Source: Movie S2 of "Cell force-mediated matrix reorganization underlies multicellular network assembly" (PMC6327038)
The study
The authors seed human umbilical vein endothelial cells on natural (Matrigel) or synthetic fibrous matrices, vary the physical properties of the matrix, and film the cells and the material under them.

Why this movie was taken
It is the crosslinked condition, to be compared with untreated Matrigel. The gel, with 1.0 µm fluorescent microspheres embedded in it, was treated with 0.1% glutaraldehyde, used to stiffen it, and the excess was neutralised with glycine. Imaging began immediately after seeding. Three panels show the same field: left, "F-Actin" (cyan), cells expressing lifeAct-GFP; middle, "Fl-uS" (white), the microspheres, which act as markers of gel position; right, the merge. Confocal fluorescence, 51 frames; the printed clock runs from 00:00 to 08:00 (an 8 h time-lapse), so about 10 min per frame. Scale bar 250 µm.

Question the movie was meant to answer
On crosslinked Matrigel, how do the cells' shape and arrangement change over time, and what, if anything, happens to the beads in the gel?

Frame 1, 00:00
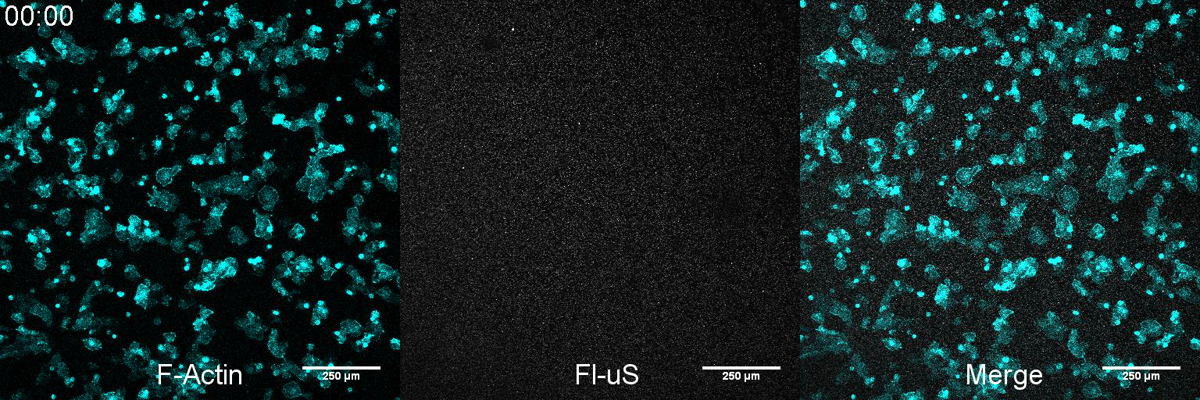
Human umbilical vein endothelial cells have just been seeded on Matrigel, a basement membrane gel rich in laminin and collagen IV. The cells grip such a matrix through integrins and pull on it with actomyosin. On soft, untreated Matrigel, endothelial cells are known to draw matrix toward themselves, elongate toward neighbours and join into cord-like networks within hours. Here glutaraldehyde has linked the gel's proteins through their amine groups, which should make it harder to deform and its fibres harder to gather. The movie therefore asks whether cells still assemble when the gel resists them. LifeAct-GFP reports F-actin, and the embedded beads would move or cluster if the gel were displaced.

At the start, the cells are still attaching and spreading, and no network links them. Compact, bright, rounded cells, probably not yet spread or lying thicker, sit among flatter, dimmer ones, some with an actin-rich rim that suggests a spreading lamella. Several are already broad, so adhesion probably began before the first exposure. Many cells touch in small clumps, which may reflect chance landing as much as active gathering. The beads are spread almost evenly, with no accumulation under cells. A bead-poor patch under a cell-free area, roughly 80 µm across, and a smaller one elsewhere are already there, so they are probably irregularities of the gel as cast; this is the baseline for later displacement.

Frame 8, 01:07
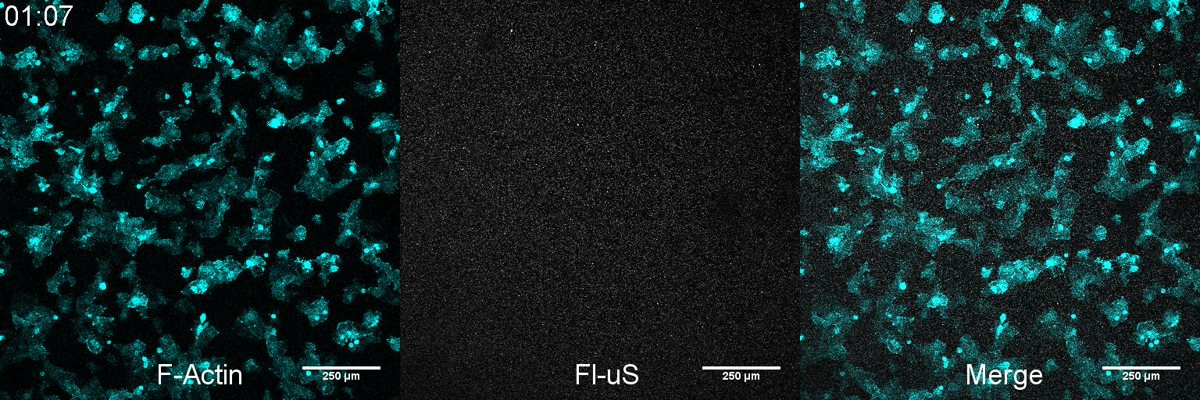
The cells are spreading on the crosslinked gel and joining into flat patches. Many of the compact, rounded cells have become broad, thin and ragged-edged, and clumps have loosened into low sheets: one tight cluster of bright cells flattens within about 20 to 40 minutes and its margin reaches a neighbouring flat cell. Clumps largely stay where they were while their edges advance, so contact comes mainly from spreading, with some short-range crawling. Actin polymerisation probably drives these lamellae outward while integrin adhesions hold them, an anchorage that a stiffer gel would support. Dimmer lifeAct signal in flattened cells fits thinner cell bodies more than loss of F-actin.

A few cells and chains are elongating, but there are no taut cords, and some cells remain round. The beads stay evenly scattered, and the brightest holds its place, so any traction is not visibly gathering the gel. It is still too early to rule out later network formation.

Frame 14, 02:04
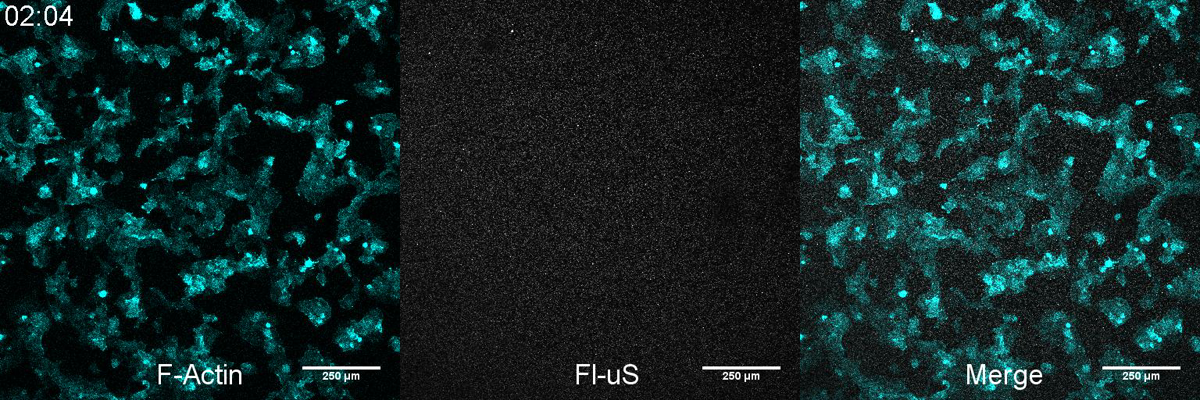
The endothelial cells are now joining their flat patches into broad, irregular multicellular strands, with almost no gathering of the gel. Their spread bodies cover about half the field, against about 40% at the start. Below one large patch, spreading cells begin to span the gap to a bright cell cluster by about 01:26, and by 02:04 a continuous bridge links them. Both ends stay nearly in place while the bridge fills in, so the cells close the gap by extending and crawling over the gel rather than by hauling the clusters together. Nearby, a pair of compact, bright cells becomes a long, thin, dimmer shape within about 30 minutes, though a few round cells have still not spread.

The bridges are wide and ragged, unlike taut cords. Cell–cell junctions, probably VE-cadherin based, may stabilise these contacts, but lifeAct cannot show that. The beads show no accumulation by eye, even beneath the new connections. Apart from a small shared drift they have moved only about 2 µm, yet they converge slightly where cells lie. The cells therefore probably do pull, and the crosslinked gel yields very little.

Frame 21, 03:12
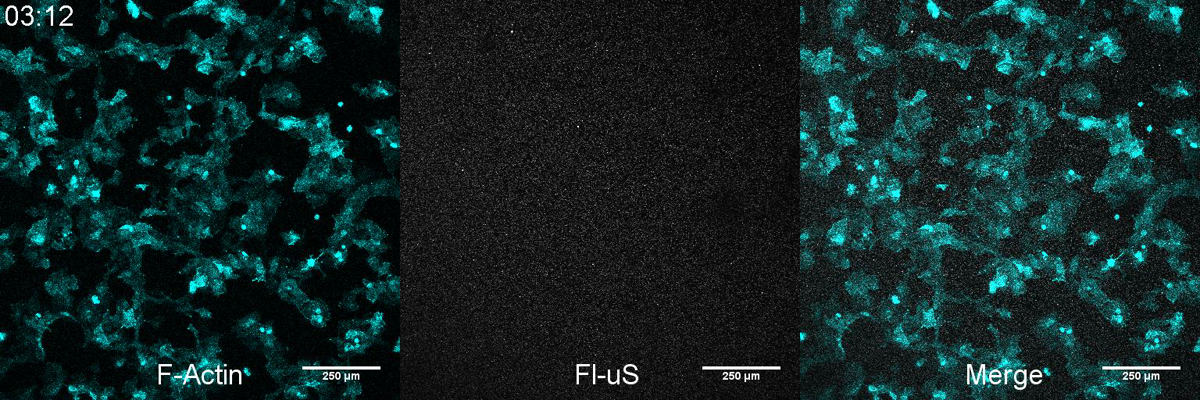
The endothelial cells are linking their separate patches into one connected expanse while single connections change shape. Between 02:04 and 03:12 the largest connected group grows from under half to about nine-tenths of the cell-covered area, though the share depends on how faint a lamella is counted. The bridge below the large patch does not thin into a cord: its waist stays about 30 to 40 µm wide. Fine lifeAct streaks converge on that waist at about 02:43 to 02:52, probably actin bundles under tension, and are less distinct by 03:12. A side branch extends from the bridge as a fine process. The patch's side arm touches the neighbouring bright cluster by about 02:14 and by 03:12 is a fine link. Beyond that cluster, an elongated cell and a rounder neighbour join into a diagonal strand by about 02:43 to 02:52, mainly by closing a short gap.

Behaviour is mixed: the bright cluster becomes slimmer and more bent, one pointed cell gives way to a compact, bright spot by 02:52, which may be retraction, and a central sheet stays flat and wide. Apart from drift, the beads have moved only about 3 µm, slightly toward cell-rich areas, so the cells rearrange far more than the gel does.

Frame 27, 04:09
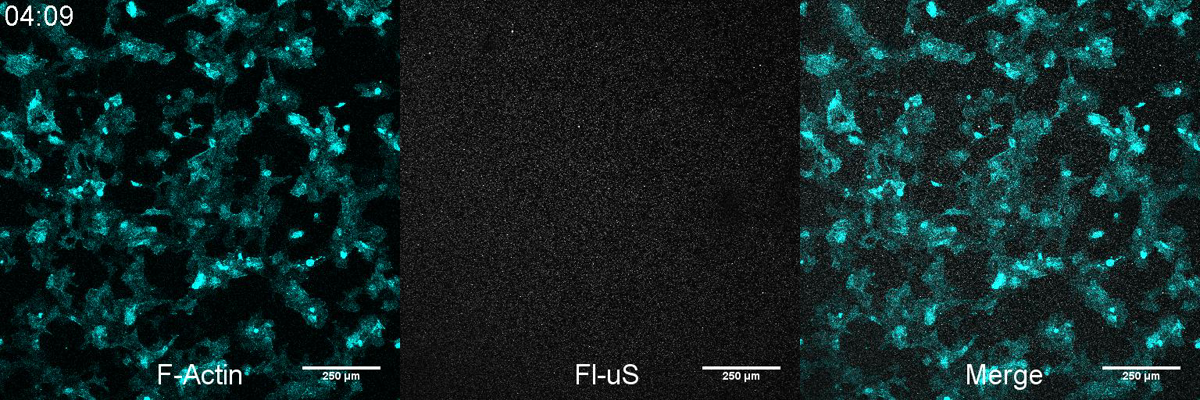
The endothelial cells are exchanging neighbours, so the network forming on the crosslinked gel is still fluid. A thin process beside the bright upper cluster lengthens until about 03:31, then separates from the cluster by 03:40 as a spindle. By 03:50 it is a small, branched cell reaching toward the flat patch opposite, whose arm advances to meet it. They appear joined by 04:00. By 04:09 the chain continues past a flat cell, with a fine protrusion toward the group above, lining one side of a cell-free gap.

Probably actin-driven protrusion finds new contacts while contractility and junction turnover release old ones; lifeAct shows shape here, not junctions or force. The cluster left behind becomes more compact, but broad, dim sheets persist elsewhere, so this is a coarse mesh rather than taut cords. No bead accumulation is visible. After a shared drift of several micrometres is removed, the beads have moved only about 4 µm since the start, still slightly converging under cells. Cells thus migrate and reconnect over a gel that they deform only a little.

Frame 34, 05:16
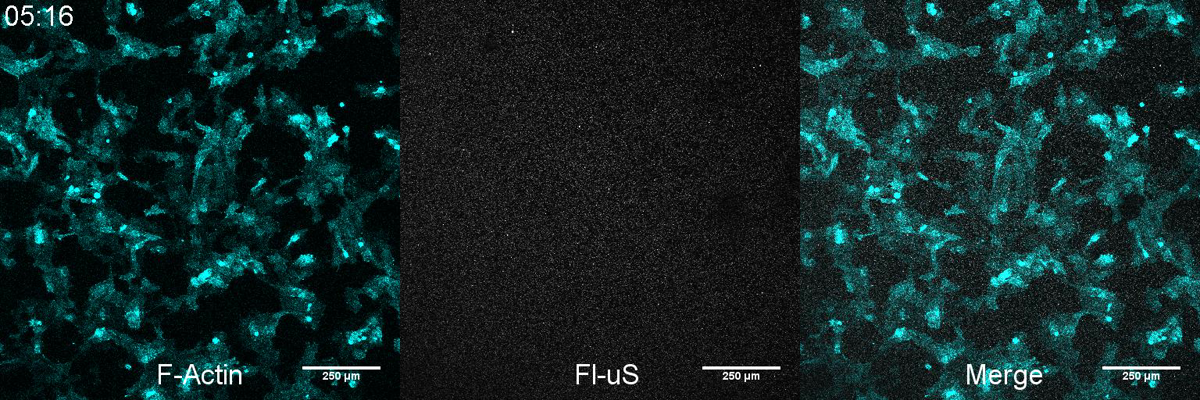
The endothelial cells are aligning within part of the sheet while breaking weak links, so the mesh coarsens without becoming uniformly cord-like. The chain lining the large cell-free gap loses its fine upper protrusion by about 04:48, and its link to the sheet is broken by 04:57. The sheet then elongates along the gap, and by 05:07 to 05:16 it has a smoother, curved margin with streaks of stronger lifeAct signal along its length. These are probably actin bundles lining up under actomyosin tension, with force supported by neighbours and adhesions to the gel. A cell left within the gap becomes a slender spindle by 05:07. Opposite, a cluster loosens while broad, dim sheets persist.

No bead bands form along the aligning cells, and bead movement relative to the field is still only about 4 µm. A bead-poor patch lies in a gap beneath the opposite group, but it has been there since the first frame, before cells could have cleared it. Uneven gel height or bead loading therefore explains it better than traction.

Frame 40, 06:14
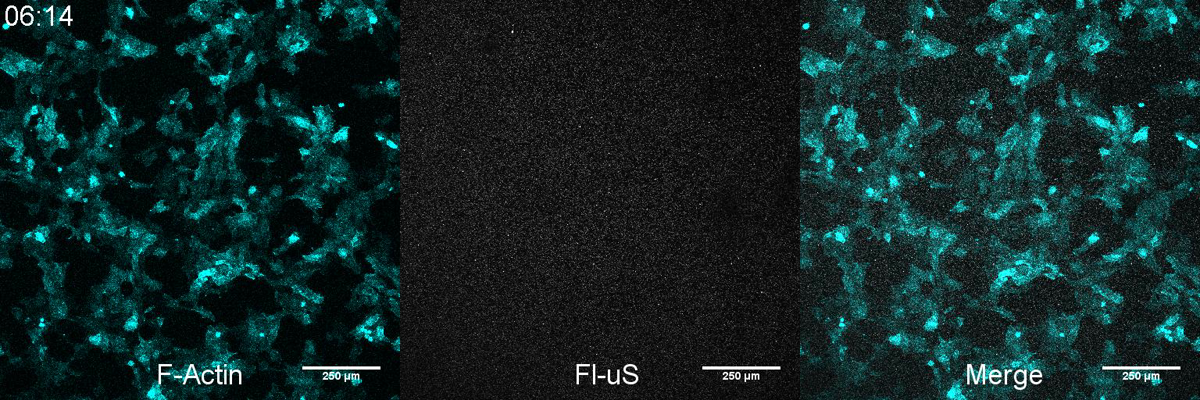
The endothelial cells keep reshaping individually at about the same pace, while their coarse mesh does not condense into cords. Spreading and retraction occur side by side: below the large gap, a compact cell starts flattening into a wedge by 05:45 and extends toward the adjoining sheet by 06:14. The spindle in the gap instead shortens from about 05:36 and is compact by 05:55. A neighbouring bright cell rounds, then puts out a process by 06:14. These reversals fit cycles of actin-driven protrusion and actomyosin retraction, probably in cells with few stable contacts; they need not mean death or division.

The long sheet beside the gap stays broad, and lifeAct streaks still run along much of its length at 06:04 to 06:14. Its cells have therefore stayed aligned for about an hour without narrowing into a cord, as if neighbours and a firm gel carry the tension. The bead-poor patch stays in place and no bead bands form. Bead movement relative to the field has reached only about 5 µm, so the gel still yields little to this continuing cell movement.

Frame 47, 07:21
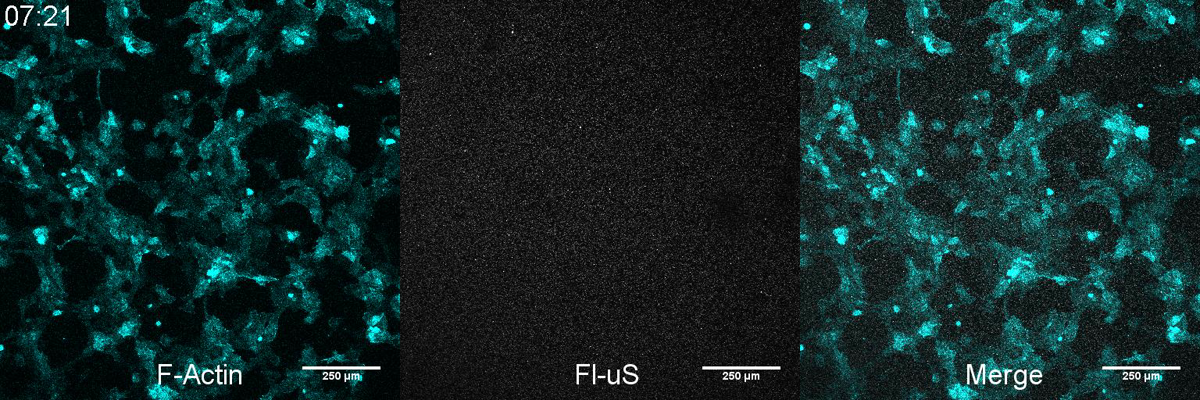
The endothelial cells are spreading into a thinner, more continuous layer pierced by rounded openings, rather than condensing into cords. The long sheet beside the large gap loses most of its aligned streaks by 06:43 and breaks into less distinct patches, although one bright strand remains along the gap margin to 07:21. By then dim lifeAct signal fills much of the space between the sheet and its neighbours. Flattening and loss of aligned actin bundles probably both contribute; bleaching is an unlikely cause, because total lifeAct signal across the field does not fall. Around a smaller gap, a cell curves along the rim by 07:02, perhaps because tension along the edge is carried by its neighbours. The compact cell inside withdraws its process and stays unspread.

Contraction continues locally: the lower bright cluster becomes more compact while its frayed side draws into one tapered extension by 06:43, which persists. This may be a process or a separate elongated cell. The bead-poor patch holds its position, and bead movement relative to the field is only about 5 to 6 µm, so the layer rearranges with little gathering of the crosslinked gel.

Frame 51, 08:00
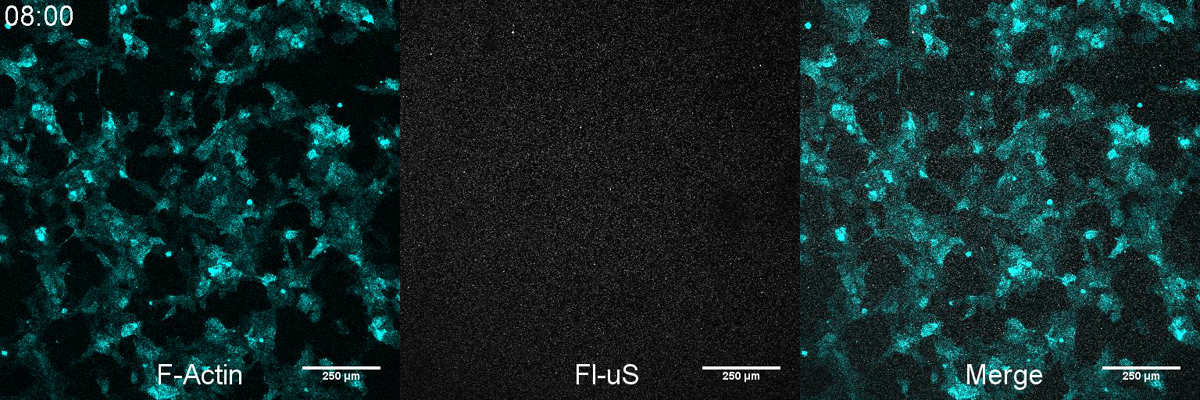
The endothelial cells end the 8 h still exchanging contacts, as an incomplete layer of broad sheets and rounded gaps rather than cords. They now cover nearly 60% of the field, against about 40% at the start. The lower cluster's tapered extension shortens from about 07:40 and is a compact, angular body by 08:00, still tethered to the cluster by a fine strand, so it was probably a separate elongated cell that has retracted. Beside the smaller gap, a rim cell sends out several processes by 07:40, then becomes a diagonal spindle by 08:00 as the layer around it opens up. At one end of the long sheet, new diagonal lifeAct streaks appear, so actin alignment can return. Actin protrusion and actomyosin retraction probably still alternate here.

The bead-poor patch remains, and no bead bands lie under clusters or strands. Apart from a shared drift of about 10 µm, the beads have moved only about 5 to 6 µm over 8 h, converging slightly under cells. In the study's untreated Matrigel movie, beads move roughly ten times farther and cells condense into cords. The crosslinked gel thus probably resists traction that the cells do exert, but force was not measured and glutaraldehyde may also alter adhesion sites.

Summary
Endothelial cells spread by actin polymerisation, grip the gel through integrins and pull with actomyosin. Whether they gather matrix depends on how far the gel yields. At 00:00 many cells were compact and lifeAct-bright, singly or in small clumps, though some had already begun spreading. By 01:07 many had flattened into ragged patches that met mainly as their edges advanced. By 02:04 broad bridges linked patches whose positions hardly changed, and by 03:12 most of the cell-covered area was one connected expanse. Cells kept swapping neighbours to 04:09, one leaving a cluster to join the patch opposite. One sheet aligned along a gap from about 05:07 to 06:14, with lifeAct streaks suggesting tensed actin bundles, but lost most of them by 06:43. By 08:00 the cells formed an incomplete layer of broad sheets and rounded gaps, still extending and retracting, and their covered area had grown from about 40% to nearly 60%. The beads moved only a few micrometres, slightly toward cells. Cells could therefore connect and rearrange while barely gathering the gel, probably because crosslinking resisted their traction; force was not measured.

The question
The movie answers the descriptive question clearly. Cells change from compact and scattered (00:00) to flat patches and wide bridges (02:04), then to a connected, spreading layer with rounded gaps (03:12 to 08:00). Some elongate, but no lasting network of taut cords forms within 8 h. The beads show no clustering or bands by eye. They share a drift of about 10 µm and, beyond that, move about 5 to 6 µm (95% within about 12 µm), converging weakly where cells lie. So matrix movement is strongly limited, not absent. In the study's untreated Matrigel movie, beads move about 64 µm relative to the field, gather under the cells, and the cells condense into cords as their covered area falls from about 40% to a quarter of the field. Cells on the study's stiff synthetic fibres also form a gap-pierced sheet, which favours resistance to deformation over glutaraldehyde chemistry alone. Related work on synthetic fibres likewise found negligible bead displacement on high-stiffness matrices (PMC10797481). These are single representative movies, and stiffness must still be separated from altered adhesion sites.

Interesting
First, sheet alignment was reversible: lifeAct streaks along the large gap appeared by 05:07 to 05:16, persisted to 06:14 and were mostly lost by 06:43; new diagonal streaks appeared at one end of the sheet by 08:00. Tension may have built up along the free edge, then dissipated as contacts changed. I am confident of the change, but unsure of its cause. Imaging phospho-myosin and VE-cadherin, with laser cuts along the edge, would test this.

Second, compact cells and clusters persist among flat neighbours, and one cell inside a small gap stayed largely unspread from about 06:14 to 07:21, with only a brief process. They may be poorly adherent, dying or locally contractile. Confidence is moderate, because brightness also reflects thickness and reporter level. A viability dye, integrin staining and a membrane reference label would separate these.

Third, the beads drift together by about 10 µm and also converge slightly under cells, which suggests that the cells do pull on the crosslinked gel. Confidence in the convergence is good, in traction as its cause moderate, since gel settling could contribute. By contrast, a bead-poor patch is present from 00:00 and stays put, so it is almost certainly an original gel irregularity. A cell-free crosslinked gel and bead tracking before and after actomyosin inhibition or cell removal would test the traction.

